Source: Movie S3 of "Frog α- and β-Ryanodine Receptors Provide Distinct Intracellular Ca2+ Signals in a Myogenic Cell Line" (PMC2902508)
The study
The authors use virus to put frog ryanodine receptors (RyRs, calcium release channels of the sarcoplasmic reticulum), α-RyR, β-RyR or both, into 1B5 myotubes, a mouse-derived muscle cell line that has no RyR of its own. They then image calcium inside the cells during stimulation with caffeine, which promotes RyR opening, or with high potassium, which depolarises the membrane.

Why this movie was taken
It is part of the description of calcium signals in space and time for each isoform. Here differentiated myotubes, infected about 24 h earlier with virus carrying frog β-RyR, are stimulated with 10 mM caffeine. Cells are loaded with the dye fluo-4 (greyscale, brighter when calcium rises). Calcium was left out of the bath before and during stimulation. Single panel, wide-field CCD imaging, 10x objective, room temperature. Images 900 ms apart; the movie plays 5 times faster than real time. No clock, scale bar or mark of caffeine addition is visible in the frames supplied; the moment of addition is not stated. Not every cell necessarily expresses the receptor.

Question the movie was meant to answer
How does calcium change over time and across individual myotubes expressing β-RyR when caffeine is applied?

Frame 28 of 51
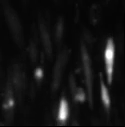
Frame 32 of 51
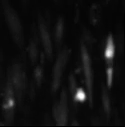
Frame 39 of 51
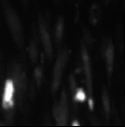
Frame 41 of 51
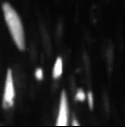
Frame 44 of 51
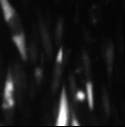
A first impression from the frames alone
A near-silent interval is followed by a clustered restart of cells with different rest times. Seen: in frames 34-37 only the rounded cell makes new releases. Then the leftmost cell fires in 38, the slender and small edge cells in 39, and the largest, central, edge-cut and compact cells by 40. Their previous starts ranged from frame 10 to frame 26. The far, spindle-shaped and upper cells do not join. Independent refilling clocks do not readily predict this convergence. Inference: a flow or temperature disturbance, a fresh pulse of caffeine, a diffusible signal, or chance. The lack of response on the upper right might reflect a bath gradient or unfinished recovery.

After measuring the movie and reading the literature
Muscle cells restart calcium firing almost together
After a near-silent pause under caffeine, seven of the eleven responding muscle cells in one movie released calcium again within three frames; this is closer than independent cells would usually give, but a disturbance of the bath and chance are both still plausible causes.

In Movie S3, mouse-derived myotubes carrying frog β-RyR answer caffeine with repeated, all-or-none calcium releases, which the paper treats cell by cell. The reader noticed that most cells fell silent and then restarted together. The pixels show this. Apart from a rounded cell that keeps cycling, no cell starts a release between frames 27 and 38. Then 7 of 11 responding cells start in frames 38-40; three stay silent to the end. One detail is wrong: earlier starts go back to frame 5, not 10.

The cause is untested. No flow record, blocker or second β-RyR movie exists, and the one internal clock, the rounded cell, runs through the restart without a reset (intervals 7, 6, 7, 6, 6, 7 frames).

Could independent refilling do it? Rests ran from 11 to 27 frames. Simulated independent cells put seven starters in some three-frame window with P 0.001-0.018. Simulated silences were followed by two or three starters, rarely seven. But with a two- or six-frame window the permutation P is only 0.07, and the pattern was picked by eye. Chance stays at about 40%.

Lamp, focus and refresh faults are unlikely. One further clue comes from a single cell. The slender cell had held a raised calcium level since its first wave. At frames 39-40 this fell almost to rest along the part that the new wave had not reached, in steps of 4-11 grey levels against at most 1.7 in earlier frames. A wave should not lower calcium ahead of itself, so I infer an influence on the whole cell. Compression could have sharpened the fall, and no other cell could test it.

A bath event is therefore as likely as chance, about 40%: solution was sucked through small wells, and a pulse of flow or caffeine could push all refilled cells. Background steadiness does not count against it, because the isolated non-responder shows no step at frame 5, when caffeine presumably arrives. A signal passing between cells is less likely, about 12%: onset shows no significant gradient, although seven cells give little power, and the rounded cell does not recruit its neighbours.

All six figures were opened; none plots timing between cells. The nearest opened paper is the source itself. What is left as new is the across-cell timing in one movie, of use mainly as a caution when reading oscillation periods from it.

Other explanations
1. Chance among independent refilling cells, about 40%, level with the bath event. FOR: about 20 onsets, one movie, pattern chosen by eye, width-dependent P (0.02-0.07); unreset rounded cell; intervals lengthen in most cells with two or more (edge-cut 5, 13, 17; leftmost 9, 19; largest 8, 27; far 9, 13; compact 14, 14), so cells can converge. AGAINST: nulls with lengthening intervals give P 0.004-0.011; does not explain the slender fall.
2. Diffusible or contact signal between cells, about 12%. FOR: leftmost first, six others 1-2 frames later; ATP-mediated intercellular waves in other cell types (abstracts only). AGAINST: no significant gradient (Spearman onset against x -0.17, p 0.72; y -0.60, p 0.16; n=7, so low power); the rounded cell fires at 30-31 and 36-37 without recruiting its close neighbours at once; 3 of 11 cells silent. No blocker test possible.
3. Washout starting at 38 (a form of bath event). FOR: 30 s after frame 5 at the stated 900 ms is about frame 38. AGAINST: release lasts to 47; S1 shut-off comes about 50 frames after onset (45 s) whereas Fig 4A shows about 33 s, so the time base is doubtful.
4. Movie or display artefact, about 5% for the grouping. Compression may have sharpened the slender fall, though changes of 1-2 levels were tracked there before. Remaining few percent: unlisted causes, such as a temperature change.
Non-joining right-hand cells: slower refilling or a bath gradient; untested.

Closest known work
Nearest opened: PMC2902508 (source): same cells, drug and oscillations, single-cell traces and within-cell waves. Left as new: only the timing across cells (7 of 11 within three frames after a pause), cause unknown.
PMC4145011 (opened at passages): in paced heart cells the effect of caffeine on release is transient, follows store content and undershoots on removal. Same: a caffeine step acts through the store. Differs: single paced cells, no group restart.
PMC6123685 (opened at passages): RyR2 in HEK293 cells oscillates with falling store calcium; caffeine gives massive release. No between-cell timing in the passages read.
PMC4785612 (abstract only): caffeine-induced leak gives waves in heart cells; no cell-to-cell timing.
PMC5553643 (abstract only): ATP-mediated calcium waves between microglia after mechanical stimulation; possible model for a signal, different cells and trigger.
Ten searches found no report of a grouped restart in RyR-expressing myotubes; they cover open titles and abstracts only.

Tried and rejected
Went against my reading: rounded-cell reset not found (intervals 7, 6, 7, 6, 6, 7); permutation P rises to 0.07 for 2- and 6-frame windows; raised-level fall seen in 1 cell only (all). Step in non-responders as a bath marker: rejected as a test, since the isolated non-responder shows none at frame 5 either. Field jump, lamp, focus or gain change at 38-40: none found. Block refresh as cause: at 25 and 49 only. Long gap alone as cause: simulated gaps recruit 2.5 cells. Double counting of neighbours: P 0.011-0.017. A front across the field: no significant gradient with n=7. A 30 s exposure ending at 38: not accepted, because the time base disagrees with Fig 4A.

